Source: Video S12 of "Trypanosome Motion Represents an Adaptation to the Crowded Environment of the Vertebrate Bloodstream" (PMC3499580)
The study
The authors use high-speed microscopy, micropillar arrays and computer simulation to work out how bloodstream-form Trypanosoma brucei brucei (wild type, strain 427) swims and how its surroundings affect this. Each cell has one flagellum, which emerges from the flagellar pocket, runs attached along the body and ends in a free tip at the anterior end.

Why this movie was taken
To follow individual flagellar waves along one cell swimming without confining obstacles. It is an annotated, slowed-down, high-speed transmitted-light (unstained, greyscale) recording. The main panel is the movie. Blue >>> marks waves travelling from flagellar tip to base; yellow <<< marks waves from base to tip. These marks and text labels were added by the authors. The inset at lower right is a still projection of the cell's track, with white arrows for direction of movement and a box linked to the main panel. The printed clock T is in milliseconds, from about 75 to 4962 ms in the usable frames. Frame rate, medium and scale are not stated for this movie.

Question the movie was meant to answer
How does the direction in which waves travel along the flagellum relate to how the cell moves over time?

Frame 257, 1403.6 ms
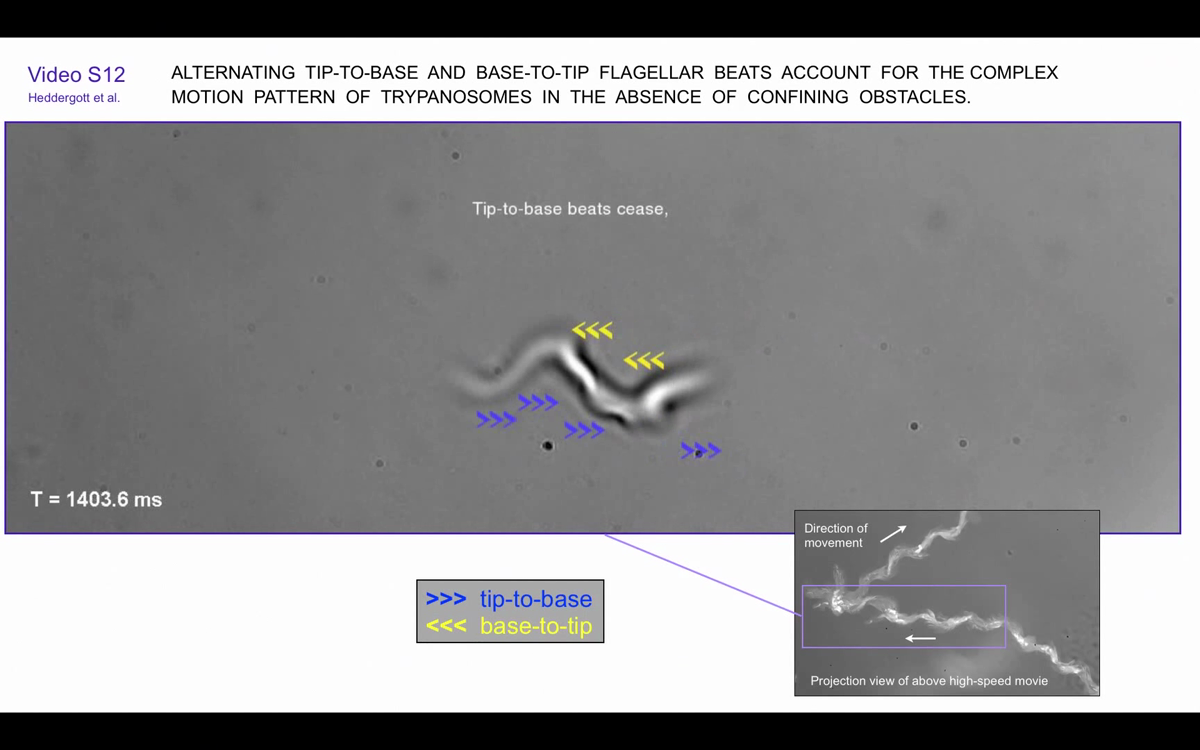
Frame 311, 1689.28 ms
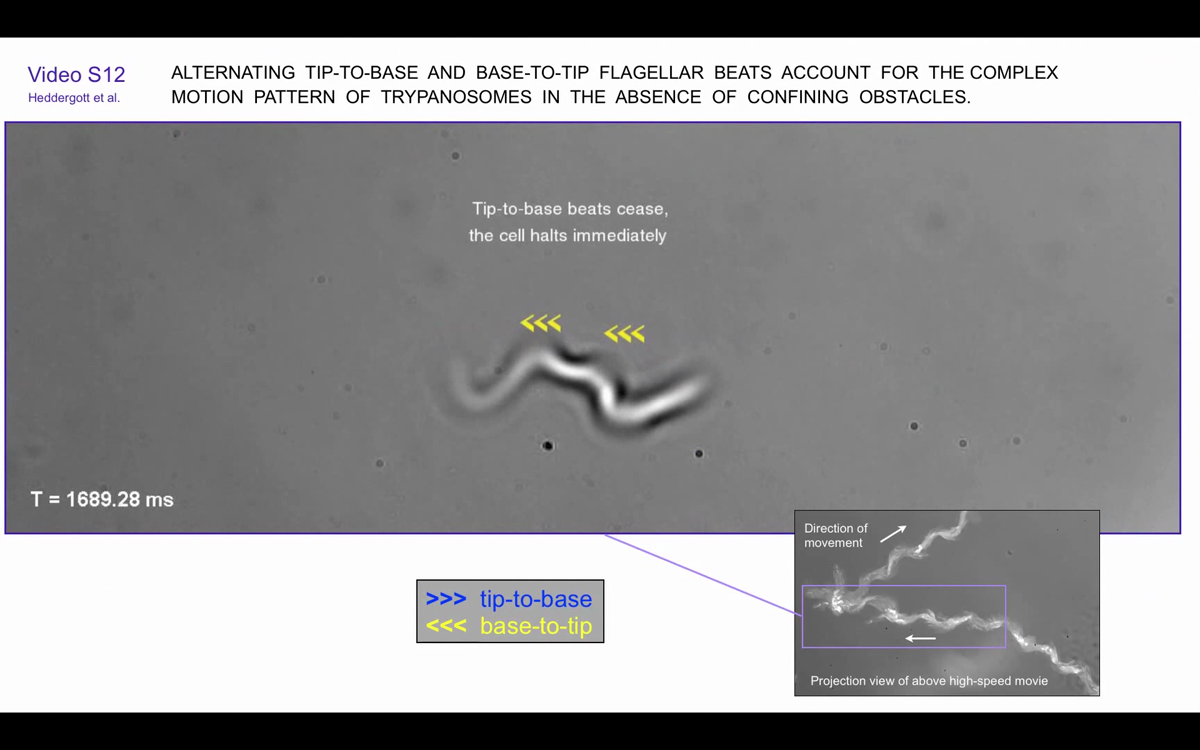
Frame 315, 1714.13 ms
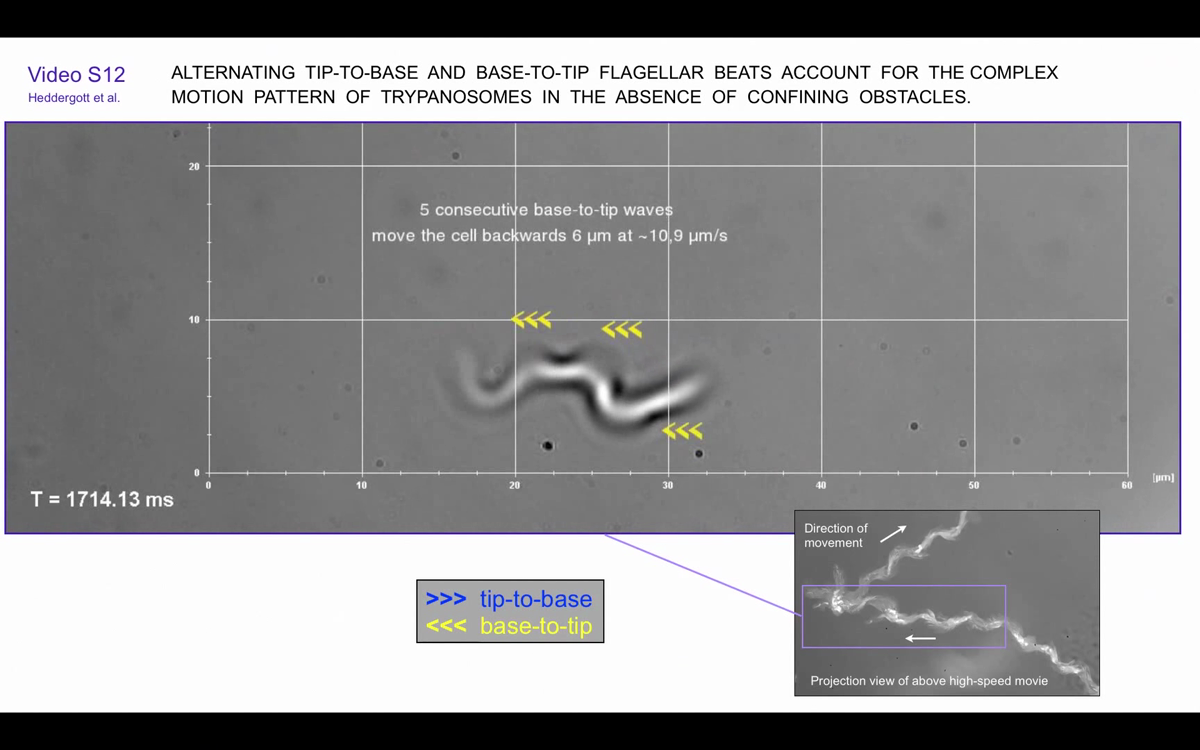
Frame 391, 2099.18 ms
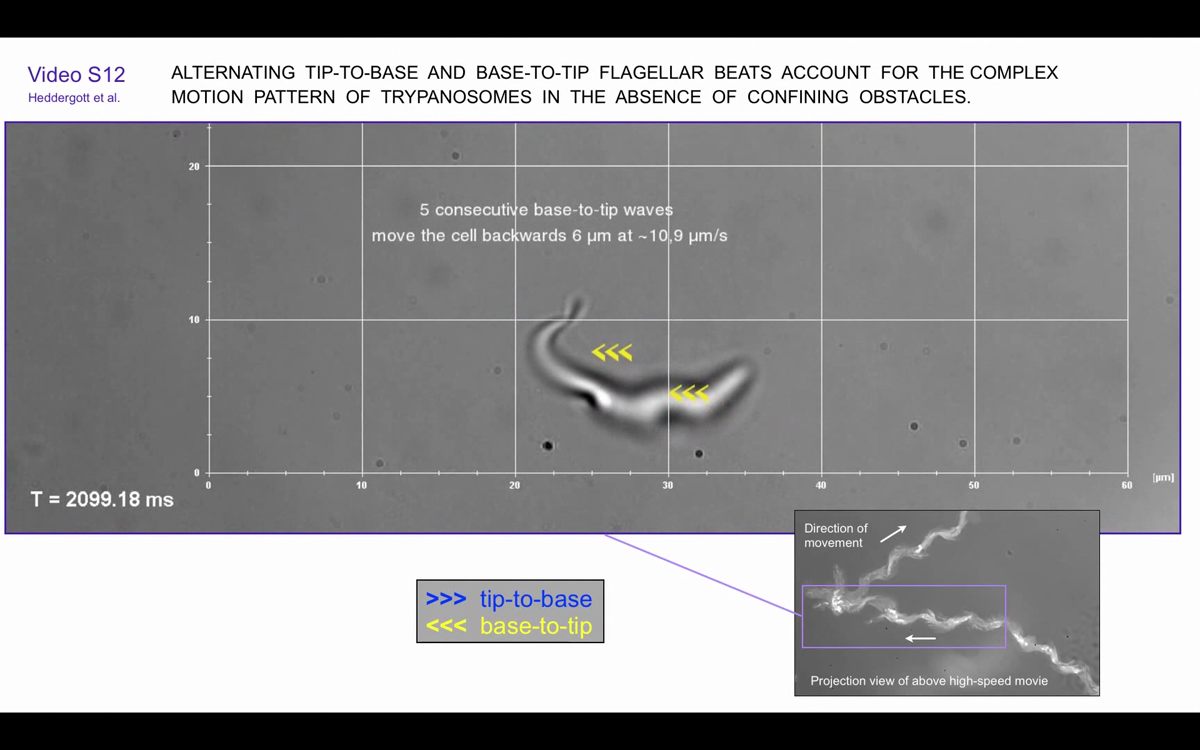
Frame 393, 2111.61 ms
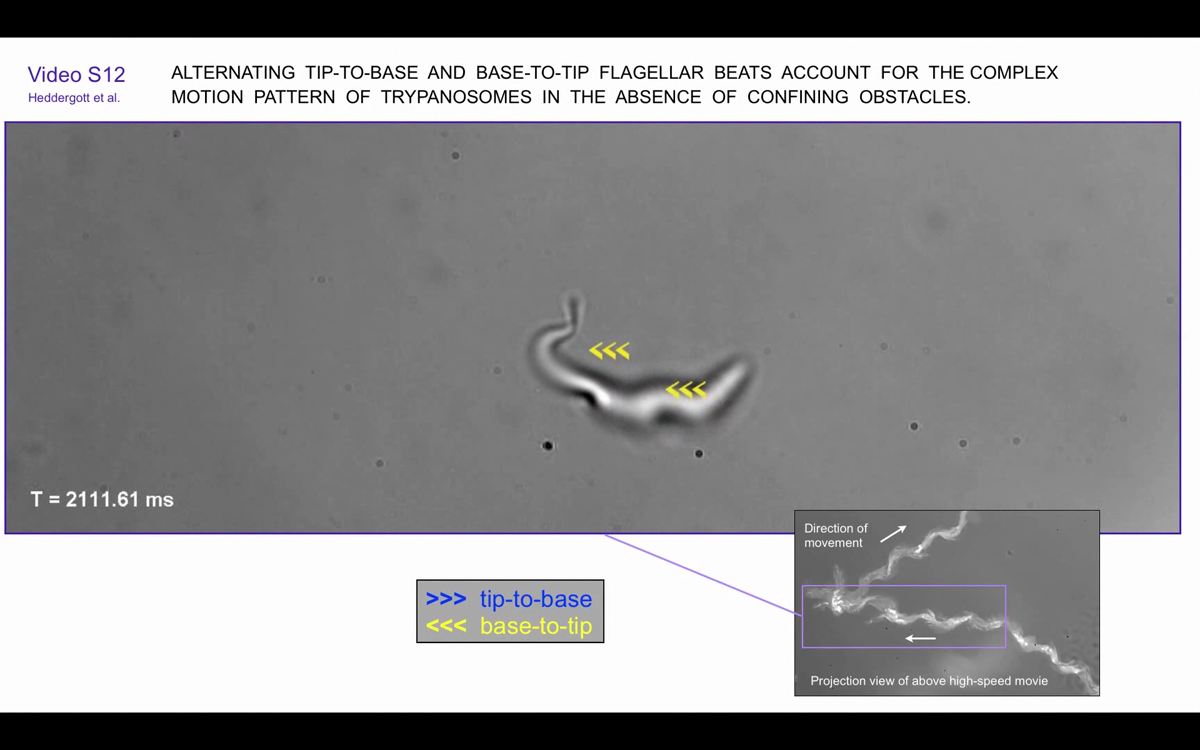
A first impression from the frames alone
Rolling seems to slow or stop around each switch to base-to-tip beating. During the first run the tapered posterior alternates sides: one side at about 75-211 ms, the other by about 645 ms, back by about 931-1068 ms, and across again by 1341 ms. In the sampled frames it then stays on that side until about 2310 ms, nearly two turns at the captioned 2 Hz, although the notes record brief foreshortening at about 1503 ms. The same dwell recurs from about 3614 to 4459 ms around the second backing. After each return of forward waves the posterior goes through a knob-like, probably end-on, view. Samples about 140 ms apart should not hide a steady 2 Hz roll. Inference: axial rotation depends on tip-started waves, and base-started waves drive translation with little roll. A nearly planar, non-rolling backing phase would let lateral bends accumulate into a turn instead of averaging out. The notes invoke rolling throughout and never tested this.

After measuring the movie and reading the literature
Parasite's side-to-side roll pauses around brief backing
In one filmed trypanosome the tail stays on one side for over a second around each of two short backward spells, which may simply be because its corkscrew roll follows distance travelled and it backs up only a few micrometres.

The deciding test, roll per micrometre forward and backward in many cells, cannot be run on this material, and the one prediction test that could be run failed. What follows concerns one cell and two backing episodes.

A bloodstream trypanosome rolls as it swims, and its tapering posterior swings from side to side. The first reader noticed that the swing stops around each switch to base-started waves. Tracking the posterior tip confirms the dwell in 2 of 2 episodes. The tail changes side at 329, 851 and 1164 ms, touches the midline near 1500 ms, and next crosses at 2563 ms; later it stays on one side from 3534 to 4578 ms. In the two windows with only base-to-tip marks, 0 of 59 and 0 of 36 frames have the tail more than 1 um across. But the first run rolls at about 1.2 Hz, not the captioned 2 Hz, and the tail also stays on the opposite side for 971 ms while tip-to-base waves are marked. The dwell is not exclusive to backing.

The interpretation, that base-started waves move the cell with little roll, does not follow. Four of five forward half-turns used 7.3-8.4 um of travel; the fifth used 11.2 um. The backings moved the tip only about 4.2 and 3.4 um, so even a perfect screw in reverse would turn 0.2-0.3 turn. Little roll is expected from little travel.

Is there unrolling? At the first switch the tail shortens to a bright knob and swings back to the side it came from. The second shows this weakly. Displacement describes tail side better (R2 0.66) than time or wave-gated time (0.19-0.35). Against this, counting forward travel alone gives 0.59, the run-1 screw predicts none of three later segments well (r 0.28, -0.10, -0.83), and the smoothed track puts the tip 2.3-2.5 um beyond where the same tail view was seen earlier. Posterior bending is visible and depth was not measured. Unrolling, pausing and a held bend all remain open.

The source paper already says that roll comes from flow past a chiral body, that it reverses in sustained backing, and that brief reversals turn the cell perpendicularly. A study of procyclic cells reports a locked, curved proximal region. What remains new is a trace of tail side through two brief reversals in one cell: an ordinary extension of known screw-like swimming. Labelling the flagellum attachment line in 3D would settle it.

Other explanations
1. First reader: base-started waves translate the cell with little roll. Probability 0.2. For: no side crossing in 2 of 2 pure base-to-tip windows; forward-only displacement fits at 0.59. Against: translation was small too, so low roll per micrometre is not shown; in 1 of 2 backings the tail clearly returns from end-on; the source reports reversed roll in persistent backward swimmers; 971 ms without a side change also occurs with tip-to-base waves.
2. Posterior held on one side by bending or a locked curve, so side is not roll. Probability 0.2. For: the posterior bends visibly at frames 371-451; a locked proximal flagellum is reported in procyclic tumbling (PMC6737910). Against: base-to-tip marks also sit over the posterior, so it was not wholly immobile; knob views look like rotation. Not excluded.
3. Sampling, repeated frames or mask artefact. Probability 0.05. 47 of 481 neighbouring pairs are near-duplicates, spread out in the part printed; contact sheets agree with the trace.

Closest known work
Nearest: PMC3499580 (source; opened in part). Same cell; already states that roll is driven by flow past a chiral body and reverses in sustained backward swimming, and that short reversals turn the cell perpendicularly. Left as new: only a single-cell trace of tail side through two brief reversals.
PMC6737910 (opened passages): 3D imaging of tumbling procyclic cells; in 75% of 28 cells the proximal flagellum did not move and held the cell curved. Differs: life stage; no roll phase through a brief backing in the passages read.
PMC4288712 (opened passages): simulation of forward, tumbling and backward motion; velocity and orientation decay, with an inset of beats per rotation for forward swimming. No roll during backing in the passages read.
PMC4752354 (opened passages): single-beat speed through reversals; turning put down to the flexible anterior flagellum. No roll phase in the passages read.
PMC3358310 (abstract only): run-and-tumble analysis.

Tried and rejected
Clock model of roll (R2 0.27), clocks gated or signed by the authors' arrows (0.19-0.35), and path length without reversal (0.49): all poorer than displacement.
Phase prediction from run 1: failed for all four models tried.
Automatic peak-to-trough measure of backing 2 failed because it found a later peak; the 3.4 um comes from the window measure.
Tail brightness as signed depth: drifts with focus, so used only by eye. The dark knob seen at the first down-to-up crossing is not seen at the crossing near 3534 ms, so a consistent roll direction is not proved.
S11 roll by eye: no count possible.
First masking attempt failed on memory, redone.

